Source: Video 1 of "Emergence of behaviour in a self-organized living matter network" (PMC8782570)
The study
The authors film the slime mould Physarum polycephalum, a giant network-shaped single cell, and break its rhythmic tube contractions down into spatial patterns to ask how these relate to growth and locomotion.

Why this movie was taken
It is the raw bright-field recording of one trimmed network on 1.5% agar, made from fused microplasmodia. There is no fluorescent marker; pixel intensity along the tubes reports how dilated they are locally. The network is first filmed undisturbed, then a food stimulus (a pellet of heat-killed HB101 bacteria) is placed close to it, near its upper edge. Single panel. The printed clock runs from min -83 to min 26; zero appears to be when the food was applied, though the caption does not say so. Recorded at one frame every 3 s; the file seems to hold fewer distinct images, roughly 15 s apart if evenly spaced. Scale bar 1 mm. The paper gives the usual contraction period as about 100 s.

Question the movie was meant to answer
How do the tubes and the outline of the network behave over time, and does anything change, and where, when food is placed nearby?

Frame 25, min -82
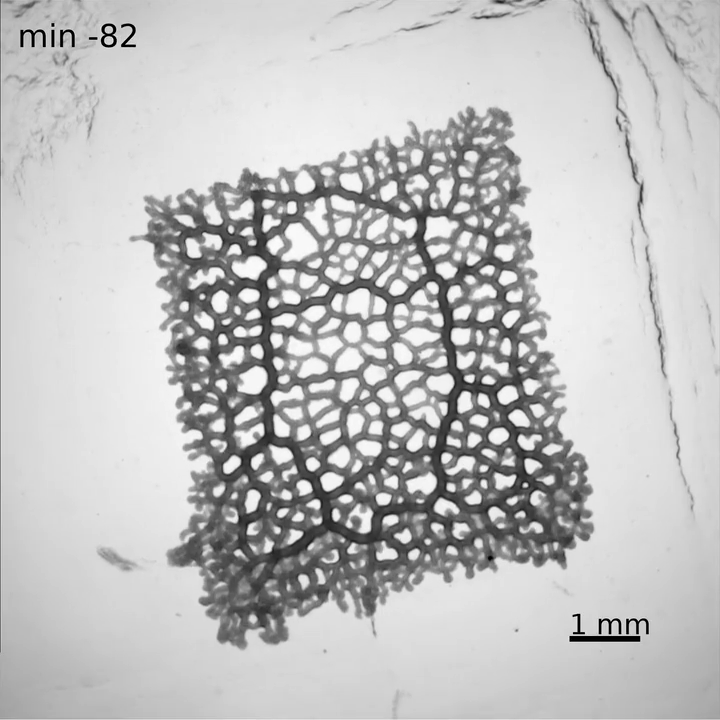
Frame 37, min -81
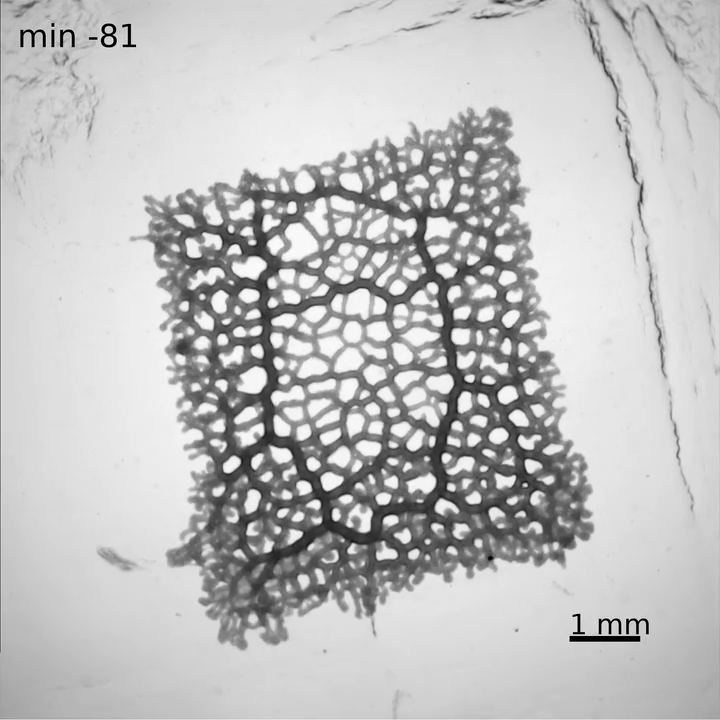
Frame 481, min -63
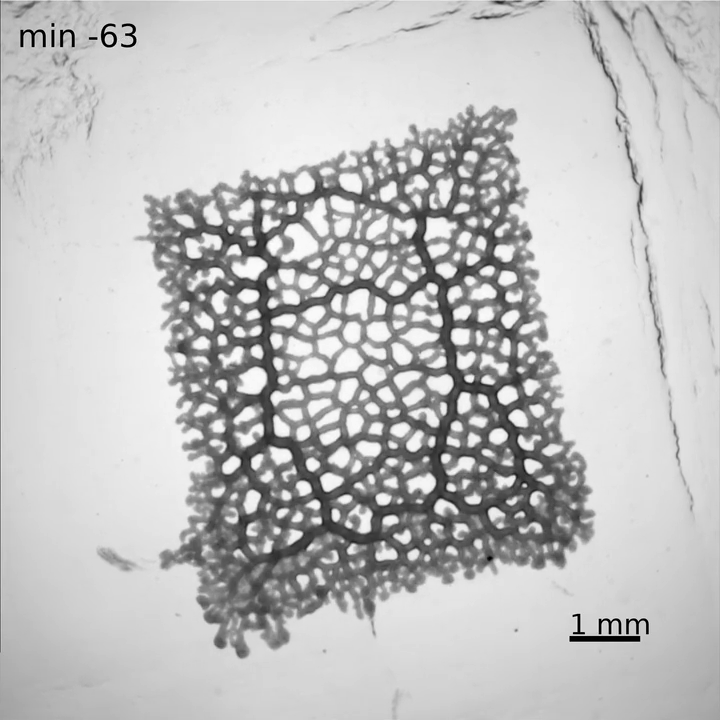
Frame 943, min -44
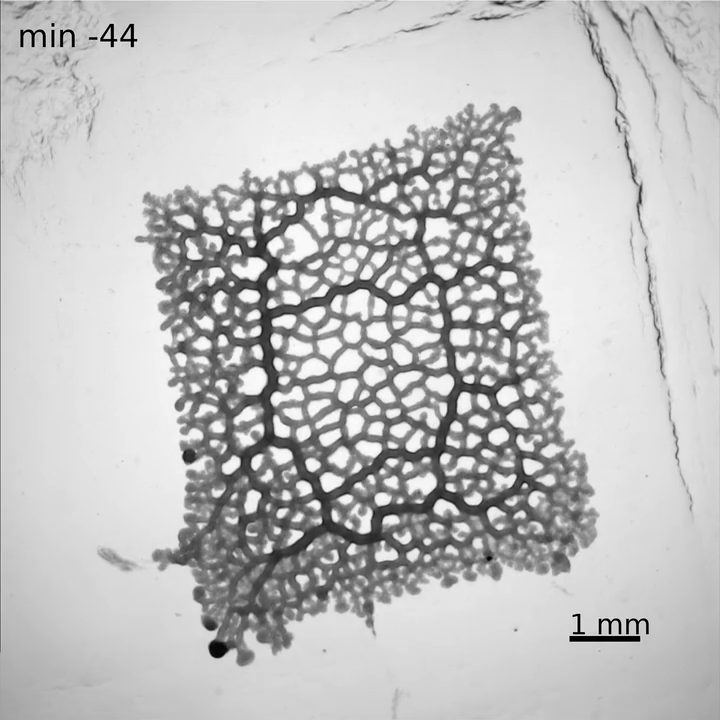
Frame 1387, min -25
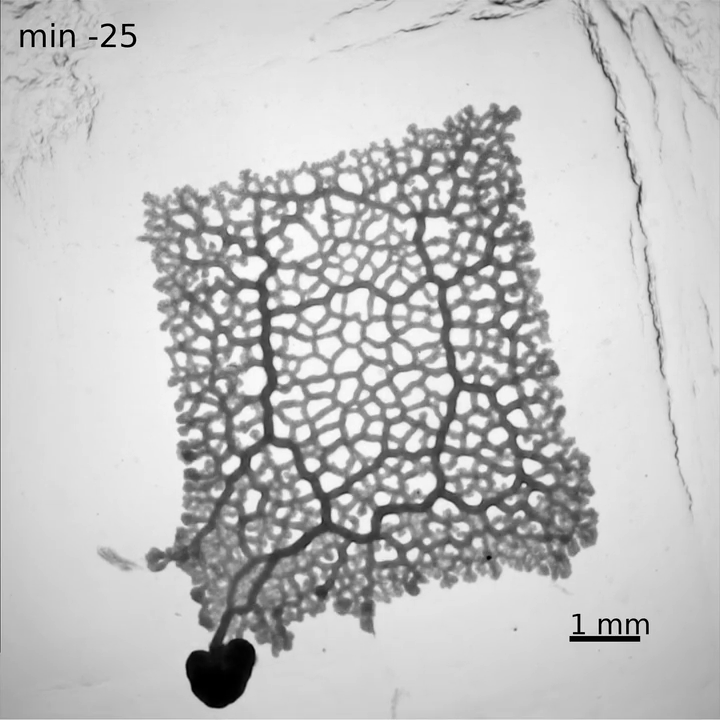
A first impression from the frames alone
Many tips swell together, then one takes over: coarsening to a single outgrowth before food. Frames: around min -55 to -51, several separate tips at both far-end corners and on the left flank become dark knobs. By min -48 only two corner spheres and one flank sphere stand out. By min -36 one corner sphere dominates and then inflates to about 1 mm, while the flank sphere fades. Inference: the swollen tips compete for shared endoplasm. The largest may win because a wider bulge under the same cortical tension has a lower Laplace pressure and better-dilated feeders, so a small random difference becomes a one-site instability. This would break symmetry without any external cue. The background describes only contraction patterns and a food response.

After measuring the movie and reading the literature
Many tips swell, one becomes the slime-mould front
Before food was added to one slime-mould network, five tips swelled and one grew into a large front; only one of the other four clearly deflated as that front ran away, and the material it gained matches a thinning of the whole network rather than the small losses of rival tips.

What would prove tip-to-tip competition is missing: no pressure, tension or stalk flow was recorded, there is one network, and the coupling test that could be run came out against it.

What is seen is one event. Well before food, four tips at one projecting corner and one on the left flank filled together. They were pumped in phase with the 1.7 min contraction rhythm, and the corner tips' absorbance rose gradually from about min -75. Their sudden look near min -55 is exaggerated by a focus change. The eventual winner tied with its neighbour until about min -54 and had been the smaller knob at min -66 to -64. It then pulled away, doubling in about 4.4 and later 1.8 min, to about 3600 px.

The four other tips did not share one fate. Against 93 rim tips chosen blind to later change, the flank tip F fell further than any other over min -44 to -31 (to 0.53; rim median 0.81), while B (0.77) and C (0.84) were ordinary. D dropped early, further than any rim tip, then partly recovered and was overrun. While the winner was pulling ahead, F rose more than any rim tip and B also rose. So "one takes over" holds; "coarsening", with the small feeding the large, does not hold as a general description.

F's slope does mirror the winner's (rho -0.80, n=11), but with trends removed the sign turns positive, for F (+0.40) and B (+0.80). Material balance points elsewhere too. During the runaway, min -40 to -36, the corner gains 2289 absorbance units, the rest of the network loses 2680, and B, C and F lose 45; the thinning is strongest far from the front. This balance fails earlier, when the choice was being made, and later it is blurred by saturation. The source of fluid during selection is therefore unknown.

Why this tip won is also unknown. Its stalk darkened early at one point, but stalk-averaged it equals that of D, which lost. Local cortex softening, proposed for Physarum locomotion onset (PMC6478327), is a sufficient but untested account. The worm germline offers a measured hydraulic instability (PMC8548275), which is not shown here.

The source paper reports and plots the single fan from clock -38 with its dominant mode. The figures opened do not show the earlier multi-tip stage. Video 2 has no field of tips. What remains new is a modest description of one front's beginnings.

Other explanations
1. Laplace/two-balloon competition between tips, as proposed (about 15%). For: W and B nearly equal then diverge; F later falls more than every other rim tip; D drops early; raw F slope against W slope rho -0.80, n=11. Against: after removing linear trends the sign reverses (F +0.40, p 0.22; B +0.80, p 0.003; C -0.31, p 0.36); F and B keep growing while W pulls ahead; B and C fall no more than the rim in general; W had no early size advantage; rivals' losses are about 2% of W's late gain. Missing tests: pressure, tension, stalk flow, other networks.
2. Better feeder decides (about 10%). For: W stalk rises 0.168 to 0.299 at one point, min -64 to -58, before W leads B, and both W and D stalks are above B. Against: stalk-averaged W 0.364 and D 0.353 are alike at -58, yet D loses. Large W dilation (0.31 to 0.53, -40 to -32) goes with the runaway.
3. Focus change (about 5%): real, exaggerates the onset and may contaminate changes near -57; cannot make the W/B split or the sphere.
4. Outside cue or trimming wound, moisture, light or corner geometry (about 10%): not tested. Four of five tips sit at one projecting corner fed by a trunk, so site choice was not unbiased.

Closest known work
PMC8782570 (source, opened): same fan, growth from clock -38; what is left is the earlier multi-tip stage and the fate of the other tips.
PMC6478327 (opened, passages) is the nearest for mechanism: in a Physarum circuit model local cortex softening draws net cytoplasm to one side and starts locomotion. Differs: two sides, no set of tips in a network.
PMC8548275 (opened, passages): C. elegans germline two-balloon hydraulic instability, with volumes and fluxes measured; the proposed idea in another system.
PMC10234634 (opened, passages): Physarum vein fate set by network-wide pressure and volume conservation; veins, not tips.
PMC7465517 (opened, passages): amoebae usually extend one pseudopod out of several Ras patches.
PMC8445475 (abstract only): hydraulic coarsening of lumens.
Searches were limited to titles and abstracts of open papers.

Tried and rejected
- All losers shrink as the winner grows: rejected, 1 of 3 measurable rivals (F) beyond the rim range; D not measurable late.
- Slope coupling of F and B to W: raw rho -0.80 and -0.56, reversed to +0.40 and +0.80 after detrending; not evidence for competition.
- Rival tips as the winner's source: rejected for the runaway, about 2% of the gain; in the selection stage rivals were gaining, not losing (B +29, F +27 over -56 to -50).
- Whole-network balance in the selection stage: fails.
- Initial size predicts the winner: not supported.
- Feeder predicts the winner: mixed, W and D alike.
- Knobs as focus artefact: partial only.
- First absorbance run failed for memory, redone.

